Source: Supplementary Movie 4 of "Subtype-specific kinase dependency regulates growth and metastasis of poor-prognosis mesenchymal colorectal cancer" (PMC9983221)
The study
The authors work with human colorectal cancer cell lines of different molecular subtypes and test what the kinase PAK2 (p21-activated kinase 2) does in them, using CRISPR-Cas9 knock-out, growth and invasion assays, mouse models and live imaging. PAK2 was already known to act downstream of the Rho GTPases RAC and CDC42 and to be involved in actin cytoskeleton remodelling.

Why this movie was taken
It compares living MDST8 cells, a line of the mesenchymal subtype (CMS4), with and without PAK2. Left panel: wild type (WT). Right panel: PAK2 knock-out (KO). Green is Lifeact-GFP, which labels actin filaments; magenta is paxillin-mCherry, which marks focal adhesions; overlap looks white. Imaging is by TIRF microscopy (60x/1.49 NA oil objective), which shows only the part of the cell close to the glass. Each panel is a selected region cropped from a larger recording (Supplementary Movie 3). One frame every 30 s; the printed clock runs in minutes and seconds from 00:00 to 62:30. No scale bar is visible in the frames shown.

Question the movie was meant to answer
How are actin and paxillin arranged in each cell, how do they change over time, and do the WT and PAK2 KO cells differ?

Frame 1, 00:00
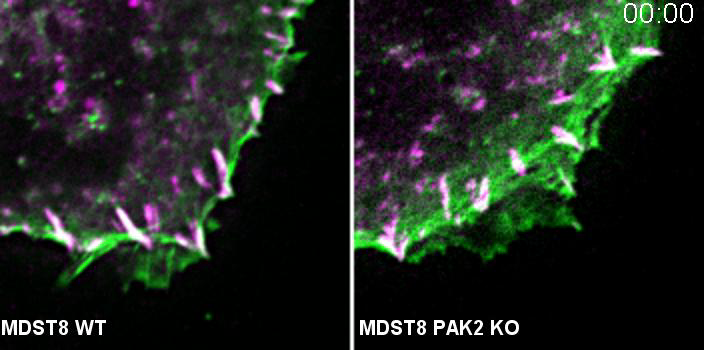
Each panel shows the edge of a mesenchymal-type colorectal cancer cell gripping the glass. There, actin polymerisation pushes thin lamellipodia outward, while myosin-driven contraction pulls on actin bundles anchored at focal adhesions. Paxillin is a scaffold in these adhesions, which link integrins to actin and normally form under the advancing edge, grow under tension and then disassemble. PAK2, acting downstream of RAC and CDC42, could influence both protrusion and contractility, so the movie asks whether its loss shifts the balance between pushing, pulling and adhesion turnover.

In the WT cell, elongated paxillin adhesions sit right at the margin, pointing roughly outward, and a thin actin cable runs between them along inward-curving stretches of edge. That arrangement suggests an edge under tension, held at discrete anchor points. Only a small, ribbed actin sheet extends past them at the lower margin.

The KO cell also builds sizeable adhesions, so PAK2 is not required to form them. Its Lifeact-labelled actin, however, fills a broader peripheral band, and several adhesions lie behind a wide, ragged sheet that carries little paxillin, probably a young or ruffling lamellipodium. TIRF shows only what lies close to the glass, and one frame of one cell each cannot establish dynamics or a PAK2 effect.

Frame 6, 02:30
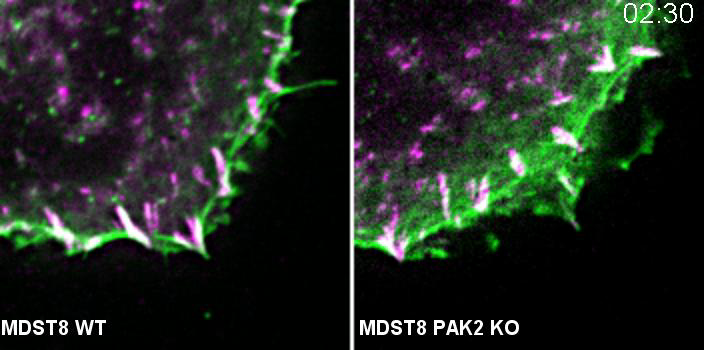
Both cells hold their edge with long-lived adhesions, while the actin protrusions beyond it turn over within a minute or two. The large paxillin plaques barely move in either cell, so their integrin-actin links outlast each protrusion. In WT, the ribbed sheet is mostly lost within the first minute, and small tufts and thin spikes come and go. By 02:30 a long, filopodium-like actin spike projects from near a lateral adhesion.

In the KO cell, the broad lower sheet fluctuates until about 01:30, then largely disappears from view, and the edge bows inward between adhesions, so this cell can pull too. The corner spike persists and has some paxillin at its tip, probably a small anchor. Meanwhile, an actin arc appears beyond the lateral edge, probably the rim of a new lamellipodium touching the glass, its middle lifted out of the TIRF layer.

This supports the earlier reading of a ruffling, weakly anchored sheet: without new adhesions under it, a lamellipodium probably lifts or folds back. KO protrusions look broader, but that is one cell each.

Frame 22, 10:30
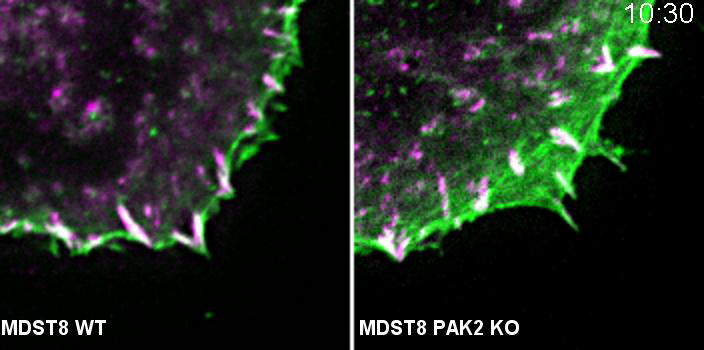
The KO cell goes through a cycle of pushing and pulling that leaves anchors behind. By 05:00 a broad, faint actin sheet, almost without paxillin, has spread beyond the lower and lateral edges. It is still there at 06:30, but by 08:00 most has withdrawn or lifted from the glass. A thin lateral spike with faint paxillin near its tip remains to 10:30. It stands where an isolated actin patch kept touching the glass from about 03:30 to 06:30, so repeated contact by the sheet has probably seeded a new adhesion. The corner spike, rooted among older adhesions, now carries paxillin along its shaft, suggesting a reinforced anchor. By 10:30 the edge is a smooth inward arc lined with actin, as expected when contractile tension pulls membrane between fixed points.

The WT cell makes only small, brief protrusions: its long spike is gone by 03:00, a second one nearer the corner at 03:30 is gone by 04:00, and fine spikes at 05:00 do not last. Two inner WT adhesions fade, one just behind the large lateral plaque and one beside the middle lower plaque, so slow disassembly is likely. The KO plaques mostly persist, hinting at slower turnover, though two cells cannot establish a PAK2 effect.

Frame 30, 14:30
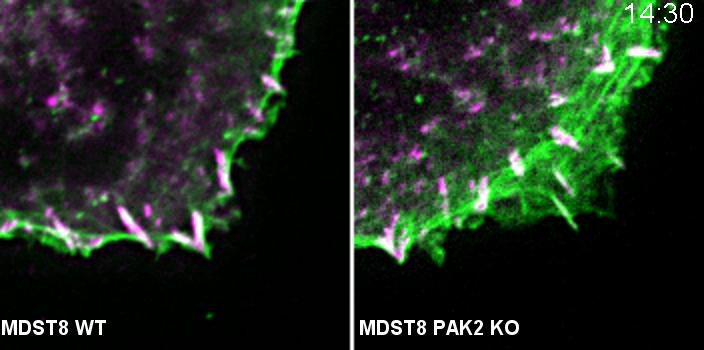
The KO cell starts another push, and this time the new sheet spreads around anchors left by the last one. From about 12:00, actin fills the space between the persistent lateral spike and the corner spikes; by 14:00 the sheet has also passed the lower inward arc, and by 14:30 it covers most of that bay. The spikes stay in place, so they probably hold the sheet close to the glass. Separate actin patches beyond the lateral edge at 12:00 to 13:00 fit a lamellipodium touching down intermittently. At 13:30 they join into a broad sheet above the lateral spike, which is already drawing back by 14:30 while the lower part still spreads, so the sectors do not move together. The old edge cable remains visible behind the new sheet at 13:00 to 14:00, and straight bundles sharpen between the lateral plaques, probably contractile edge actin being incorporated as stress fibres. Little new paxillin appears beneath the sheet.

The WT cell again makes only brief spikes and tufts, most lost within a minute or so, and its anchored edge gains almost no ground. The contrast is now protrusion breadth and persistence, though still in one cell each.

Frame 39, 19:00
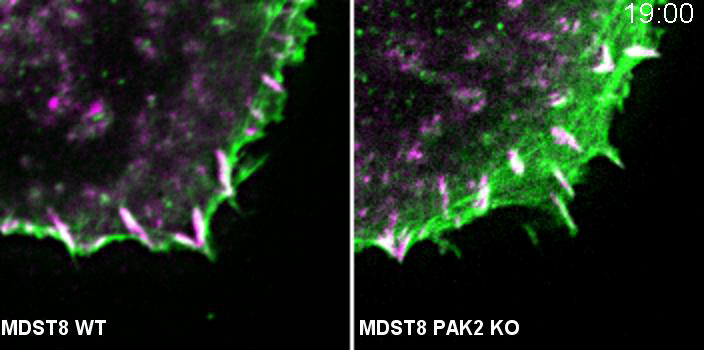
The KO cell pulls back the unsupported parts of its new sheet around fixed anchors. Between the lateral and corner spikes, the front has gone by 16:00, leaving a concave, actin-lined edge; a sheet touches down there again at 16:30, but the edge is concave once more at 18:00. The lower sheet lasts longer, breaks into loose actin strands around 17:00 to 17:30, and by 19:00 is a smooth inward arc. This supports the earlier suspicion that a sheet with little paxillin would withdraw, probably through contraction and failure to adhere.

The spikes stay put while paxillin becomes clearer along their shafts; in the long corner spike it lengthens by about two thirds between 15:00 and 18:00, suggesting a maturing adhesion that now bears edge tension. Dense actin still reaches the base of the lateral spike, slightly outside its position at 10:30, but the edge there is still moving and the lower bay has gained little.

The WT cell's lateral tufts at 16:00 are lost by 17:00, and a lower ruffle at 18:00 is gone by 19:00. A small paxillin spot beside a lower plaque also fades, consistent with disassembly. New lateral actin at 19:00 is too recent to count as advance.

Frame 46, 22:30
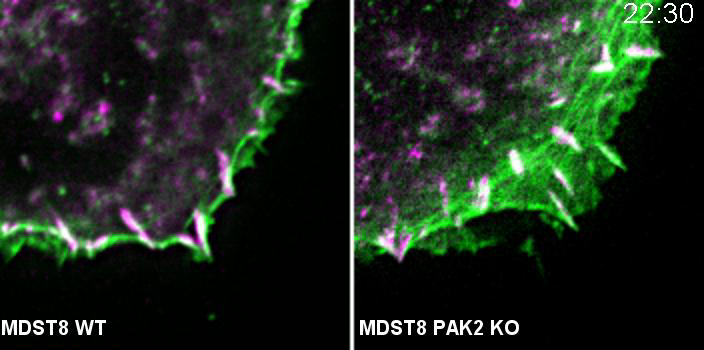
The KO cell finishes its retraction and then pushes again from the same anchors. By 20:00 contraction has drawn the edge into deep, actin-lined arcs on both sides of the lateral spike, back almost to the large inner plaque. The cell has kept its anchors but not most of the sheet between them.

From 21:00 actin spreads first between the lateral and corner spikes, then above the lateral spike by 22:00, and by 22:30 a ragged sheet fills both gaps. Straight bundles stand out behind it, probably the former contractile edge. The lower arc stays taut, with only loose actin patches beyond it, likely a sheet touching the glass intermittently. Paxillin is still sparse under the new actin, so this push looks as reversible as the last.

The WT plaques hold while ruffles flicker around them: a corner tuft lasts under a minute, and others at the lower and lateral edges are similarly brief.

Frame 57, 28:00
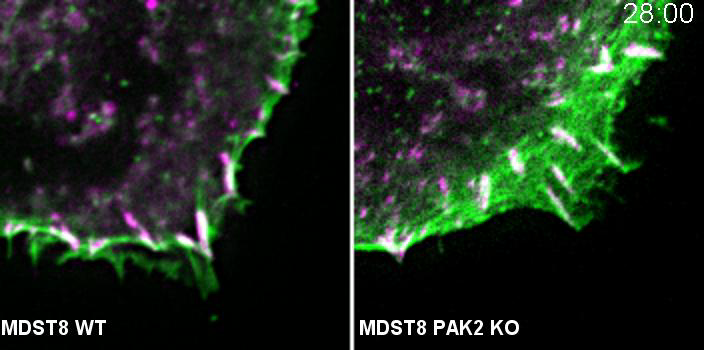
The KO cell withdraws one sector of its edge while keeping the next one spread. Above the lateral spike the sheet expands until about 24:00, reaching from the spike to the uppermost plaque. By 24:30 its middle has dimmed while its rim stays bright, so the sheet has probably arched out of the TIRF layer before withdrawing. Only fragments remain at 26:00, and by 27:00 a smooth concave edge spans the spike and the plaque, as expected when contraction outpaces adhesion. Between the lateral and corner spikes, however, the sheet stays out past 26:00 and only thins at 27:00 to 27:30, so the edge does not cycle as a whole. The lower sheet breaks into strands at 25:00 and its arc is taut again at 28:00, with no clear gain. The spikes survive each collapse. Paxillin along the lateral spike has about doubled in length between 21:00 and 24:00 as the sheet ran over it; in spreading fibroblasts, filopodial shaft adhesions likewise elongate when a lamellipodium overruns them (PMC4167701).

In WT, ruffles at 24:30 to 25:00 fade by 26:00, but a broader ribbed fringe extends beyond the lower and corner adhesions at 28:00, so this cell can also push a sheet. The middle lower plaque thins at mid-length, consistent with disassembly.

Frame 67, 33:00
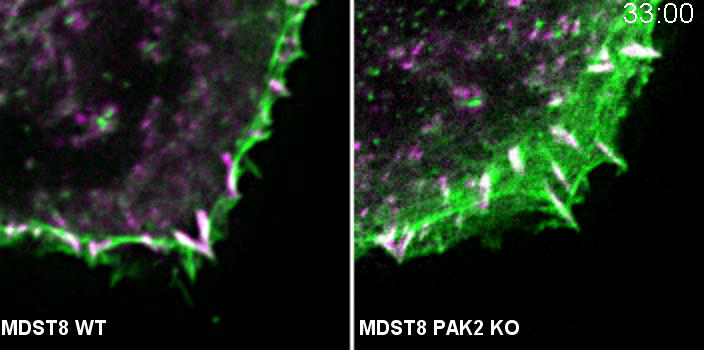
The KO cell pushes and pulls in neighbouring sectors at different times. Between the lateral and corner spikes, a thin sheet expands until 29:00, dims for a frame at 29:30, is back at 30:00 to 30:30, then shrinks to fine spikes and a taut, actin-lined arc by 33:00. Over the same minutes, actin partly refills the bay above the lateral spike, and from 30:30 patches beyond the lower arc grow into a broad, ragged sheet. Protrusion and contraction are therefore probably balanced locally, between anchors. The former lower edge cable remains behind the new sheet, consistent with its retention as a contractile arc; the main plaques and spikes hold throughout.

The WT cell loses most of its ribbed fringe within 30 s, leaving scraps at 28:30 and a detached-looking patch at 29:00, perhaps a sheet lifted between contacts. Later spikes and tufts are brief. Its middle lower plaque, already narrowed at mid-length, loses its inner half between about 28:30 and 32:00, going from a long inward streak to a short one at the margin; only a faint inner remnant lingers. This is disassembly of the inner part in a few minutes, perhaps because its inward pull has weakened.

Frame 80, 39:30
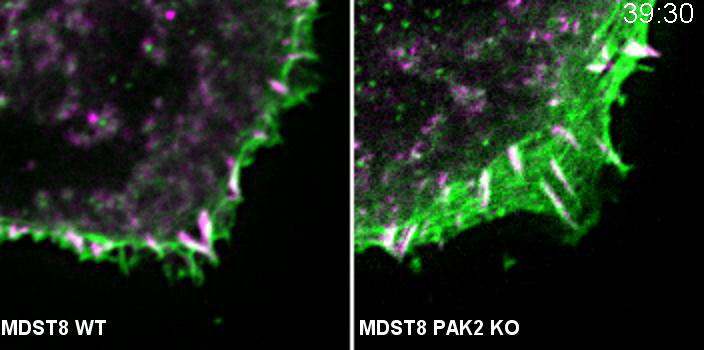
The KO cell again contracts and protrudes in neighbouring sectors at once, supporting local control between anchors. Above the lateral spike, actin gathers into thick bundles from about 34:00, and by 39:30 a deep, smooth arc spans the spike and uppermost plaque, consistent with rising tension. Between the lateral and corner spikes, the taut arc at 34:00 gives way to a sheet with a fringe that wraps the spike tips by 39:30. The lower sheet withdraws, advances again as successive arcs at 36:00 to 38:00, then withdraws once more; dense actin lies outside the old cable at 39:30, but this margin is still moving.

Paxillin in the corner spikes brightens slightly without clear lengthening, while a small inner adhesion has lost over half of its starting paxillin and the large inner plaque near it has thinned. KO adhesions therefore do turn over, which weakens my earlier hint of slower turnover.

The WT cell sends out a burst of spikes and fringe from its lower edge at 35:30 to 37:30, mostly lost by 38:30, when its lateral edge is a taut cable. Short tufts return by 39:30 without new anchors.

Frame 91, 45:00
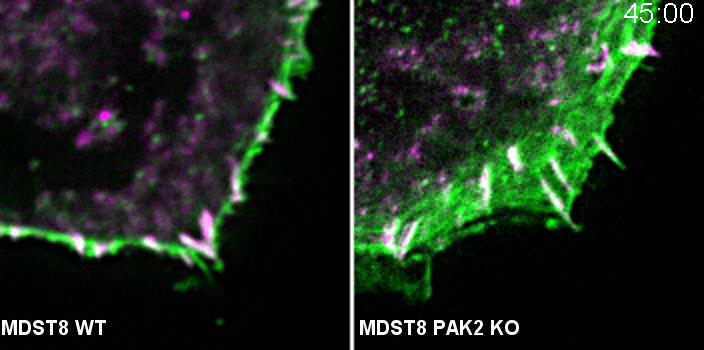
The KO cell fills the bay above the lateral spike, the sector under most tension at 39:30, then pulls back again. Actin patches appear outside the thick edge bundles from 40:00 to 41:00 and become a sheet by 42:00. From 43:30 this sheet shrinks, and at 45:00 a nearly straight margin lined with parallel bundles runs to the base of the lateral spike. The deep arc has thus straightened, perhaps as the old cable merged with newer bundles, but the cell covers no more glass here than at 39:30.

The sheet between the lateral and corner spikes withdraws by 41:30, partly refills with loose actin at 42:30, and is gone by 44:00, leaving the lateral spike's shaft exposed yet still anchored. Beyond the lower arc a faint sheet flickers while the arc itself stays taut at 42:30 to 43:00; by 45:00 a thin actin rim lies outside it across a dark gap, perhaps membrane arched off the glass. Near the paired plaques a long, thin actin spike grows out between 40:00 and 43:30, so far with little paxillin, and a broad sheet spreads beside it by 45:00.

In WT, long lateral spikes at 41:30 are gone by 43:00 and a lower ruffle by 45:00, leaving a smooth, cable-lined lower edge on persistent adhesions.

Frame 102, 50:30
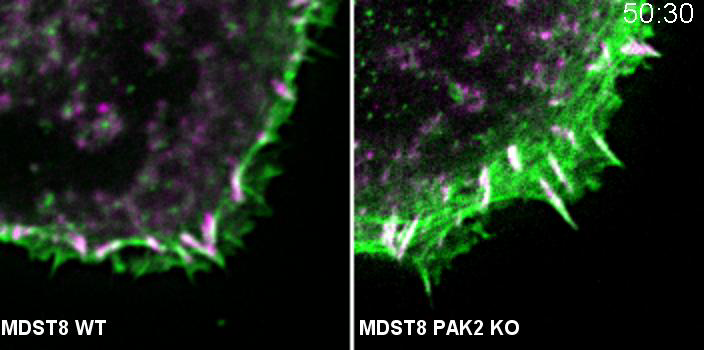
The KO cell contracts, then protrudes again around the same anchors. Above the lateral spike the edge bows inward by 47:00 to 48:00. Small tufts appear there at 48:30, and by 50:30 a small ragged sheet lies outside straight actin bundles. Between the lateral and corner spikes, a thin sheet starts at 49:30 and reaches nearly to the lateral spike's tip a minute later. The rim beyond the lower arc collapses by 47:00, probably because that arched membrane never adhered, and the arc stays taut. The sheet near the paired plaques is lost by 47:00, leaving the spike beside them standing, and a new one then grows in the angle between this spike and the lower arc.

The WT cell is also bursting. A lateral fringe at 47:00 is lost by 48:00, detached-looking patches at 48:30 suggest membrane lifted between contacts, and by 50:30 ribbed actin extends along both edges. Its adhesions and scalloped cable remain behind, without obvious new paxillin. WT therefore also protrudes broadly, but its fringes so far last only a minute or so.

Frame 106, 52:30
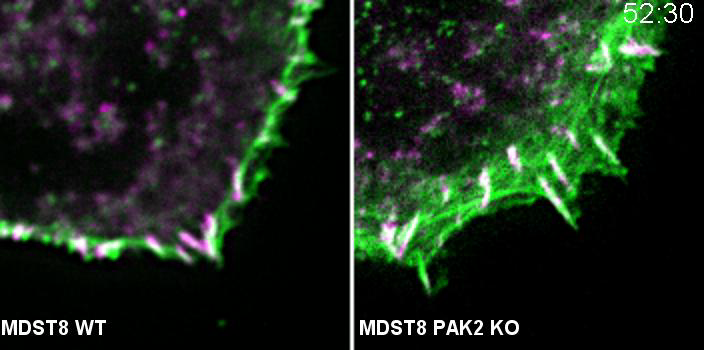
The WT cell ends its burst almost as fast as it began. Actin between the corner and the nearest lateral plaque has mostly gone by 51:00, leaving detached-looking patches, and the lower fringe collapses to a few bent spikes by 51:30 and a smooth cable by 52:00. A second lateral fringe thins to spikes and tufts by 52:30. The plaques stay put and gain no obvious new neighbours, so these protrusions probably lift or fold back before adhesions can form, although TIRF cannot tell lifting from disassembly.

The KO cell again splits its behaviour by sector. Above the lateral spike, the sheet keeps widening until its ragged margin nearly bridges the spike and the uppermost plaque, with a dimmer patch inside that has perhaps lifted. The sheet near the paired plaques meanwhile shrinks back, and by 52:30 a smooth arc lined by several actin strands spans to the long corner spike, consistent with contraction between fixed anchors. Paxillin remains sparse under the new upper sheet, so it may not last.

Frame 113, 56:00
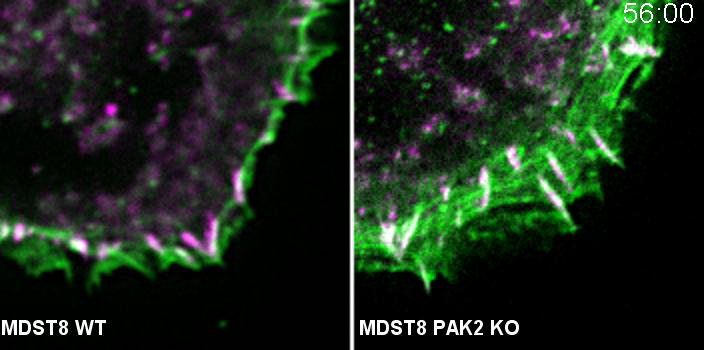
The KO cell reverses its two sectors. The sheet above the lateral spike peaks around 53:30 to 54:00, then pulls back by 55:00 to an edge lined with straight actin bundles, as its sparse paxillin suggested it might. A thin actin loop at 55:30 lasts less than a minute, while the edge stays shallower than the deep arc of 39:30. Meanwhile, the taut lower arc gains ragged actin patches at 53:30, and by 55:30 a broad sheet spans from the spike beside the paired plaques to the long corner spike. By 56:00 dark gaps separate this sheet from the old cable, perhaps where it has lifted. The spikes again border the advance without moving.

The WT cell sends out lateral spikes at 54:00 that are gone by 55:00. Then, within 30 s, its smooth lower edge gains a scalloped, pointed fringe beyond unmoved plaques. Such sudden appearance may partly reflect an existing ruffle settling onto the glass, rather than polymerisation alone.

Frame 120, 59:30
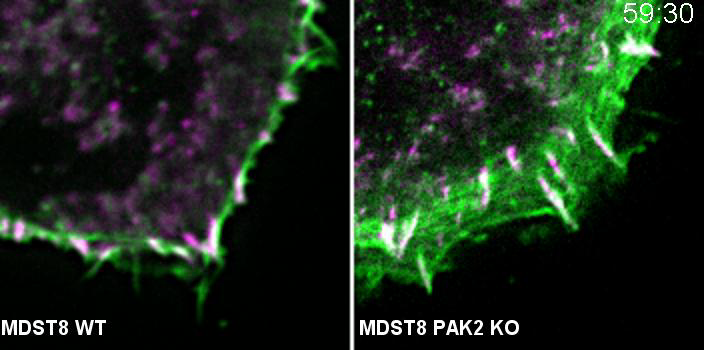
The KO cell loses its broad lower sheet but re-forms its taut edge slightly farther out. The sheet dims by 57:30 and by 58:00 survives only as loose actin patches; a strand then becomes a continuous, actin-lined arc from the spike beside the paired plaques to the long corner spike by 59:30. This fits an unanchored lamellipodium lifting or disassembling while myosin tension bundles the remaining actin. The new arc lies just outside the old cable, which has blended into the band behind it. Small paxillin streaks sit within that band, perhaps helping retain ground, although earlier apparent gains here were lost. Between the lateral and corner spikes, an actin loop at 57:00 fills in by 57:30, withdraws to a smooth edge by 58:30, and a faint sheet is back at 59:30. New actin also spreads on the far side of the spike beside the paired plaques.

The WT fringe is gone within 30 s, then loops and patches flicker until 58:00. By 59:30 thin, probably filopodial spikes project from the corner and lower edge, still without obvious new adhesions.

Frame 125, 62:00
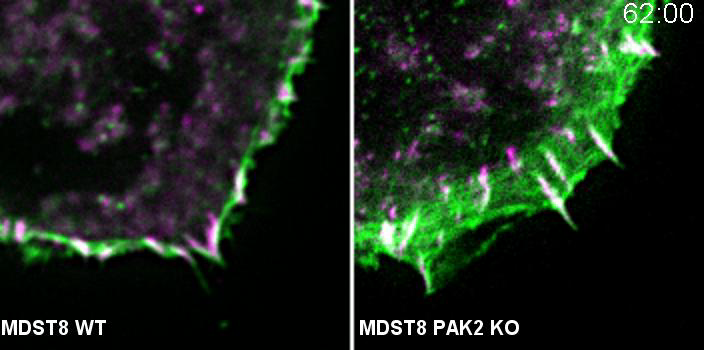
The KO cell again pulls tight, then probes outward from fixed anchors. Above the lateral spike, an actin loop reaches beyond the edge at 60:00. By 60:30 the space inside it is filled, and the margin is still nearly straight at 62:00, so this sector has a modest gain, though earlier ones were lost. The thin sheet between the lateral and corner spikes withdraws by 60:30 to a taut arc, with only a small fringe near the corner by 62:00. The sheet beyond the spike beside the paired plaques also shrinks. The lower arc stays taut until 61:30, then an actin rim suddenly spans its bay across a dark gap, probably arched membrane touching the glass. The arc itself has not advanced since 59:30, so the slight gain I noted is not building.

The WT cell's lateral fringe at 60:30 is gone in 30 s, and its ribbed lower fringe shrinks by 61:30; one thin corner spike remains. Both cells' main adhesions outlast these protrusions, but the KO cell's actin band is broader. With one cell each, attributing that to PAK2 remains tentative.

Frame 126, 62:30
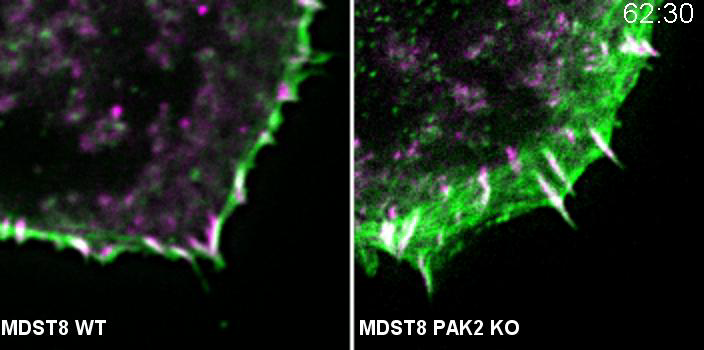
The KO cell closes the dark gap behind the actin rim that had just spanned its lower bay. The rim now lies closer to the old arc, and loose actin strands fill the space between them. The raised membrane has probably settled onto the glass while being drawn back, although actin assembling in the gap could look the same. The spikes on either side do not move, and no clear paxillin appears under the new actin, so this may be another temporary gain.

The WT cell loses the ragged actin patch outside its lower edge within 30 s, leaving a cable between unmoved plaques, while a short tuft sprouts beside an upper lateral adhesion. Small actin protrusions thus still turn over around stable anchors.

The movie ends with both cells cycling: brief fringes and a thin edge in WT, broader sheets and a thicker actin band in KO. The WT edge has not advanced; its apparent shift is drift of the view, because a speck on the bare glass moves with it. The KO cell's taut lower arc ends only slightly outside its earlier taut positions, by about a fifth of the actin band's width. One cell each cannot tie the difference to PAK2.

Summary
Both cells keep an edge under apparent tension between paxillin-rich adhesions, while actin protrusions push out and are lost within minutes. Between anchors, probable myosin contraction draws the margin into actin-lined arcs.

The WT cell makes spikes, tufts and ribbed fringes that rarely last more than a minute, with larger bursts throughout (for example 16:00, 28:00, 36:00, 40:00, 47:00, 50:30, 56:00). The KO cell spreads broader sheets that persist for minutes, then withdraw to taut arcs (10:30, 20:00, 39:30). There is no regular edge-wide rhythm: the two sectors flanking the lateral spike tend to move together in the first half hour and independently afterwards, and the lower sector follows neither closely.

Adhesions outlast individual protrusions, but both sets are remodelled. WT's middle lower plaque loses its inner half between 28:30 and 32:00, and total WT paxillin area falls by roughly a quarter even after allowing for fading. In KO, inner plaques lose up to about three quarters of their paxillin while the spikes gain it, so total adhesion area barely falls and the adhesions shift outward. The WT panel drifts, as a speck on the glass shows, and its edge stays where it was. KO's taut upper and lower arcs end modestly farther out.

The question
Partly answered. WT confines Lifeact mainly to a narrow edge cable, with adhesions at the margin. KO's actin band is about three times as wide, with many bundles, and adhesions both within it and along projecting spikes. About half of KO's protrusion coverage comes from visits of two minutes or more, against about an eighth in WT; the extent of WT protrusion is nearly unrelated from one minute to the next, whereas KO's stays correlated for about four minutes. The frames at 19:00, 39:30, 52:30 and 62:30 show the arrangement; 12:00–20:00 and 52:30–58:00 show KO's slow changes, and 50:30–52:00 and 56:00–59:30 WT's brief fringes. KO still forms adhesions, appears to contract and turns over paxillin, so PAK2 is not essential for these. In other cells PAK2 sits in focal adhesions, and earlier knock-down work found that it restrained RhoA (reviewed in PMC6868145), so its loss could favour bundled, contractile actin; that is a guess here. The crops also matter: in the full recording the same WT cell spreads a broad actin sheet on another side as it parts from a neighbour. With one cropped region from one cell each, and no rescue, the differences cannot be assigned to PAK2.

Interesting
KO spikes seem to mature into adhesions. Paxillin along the long corner spike lengthens between 15:00 and 18:00, along the lateral spike between 21:00 and 24:00 while a sheet covers it, and the spike beside the paired plaques, first seen near 40:00, gains paxillin from about 50:00. In spreading fibroblasts, filopodial shaft adhesions mature only where the lamellipodium nearby advances and retracts, and this fails when myosin light chain kinase is blocked (PMC4167701). KO's repeated sheets may do the same and relocate the adhesion band outward. Moderately sure. Test: image myosin-X with paxillin, and block formins or myosin light chain kinase.

WT adhesions change from long, inward-pointing streaks (00:00, 19:00) to shorter ones at the margin, some lying slightly more along the lower edge (52:30, 62:30). Tension may have shifted from inward bundles to the edge cable. Fairly sure of the shortening, unsure of the cause. Test: traction force microscopy with orientation tracking in many cells.

KO sectors between anchors often protrude and contract independently (26:30, 33:00, 39:30, 56:00). Adhesions may partition RAC and RHO signalling or membrane tension. The timing is fairly clear, the mechanism a guess. Test: RAC/RHO biosensors, local laser cutting of cables, and PAK2 re-expression.

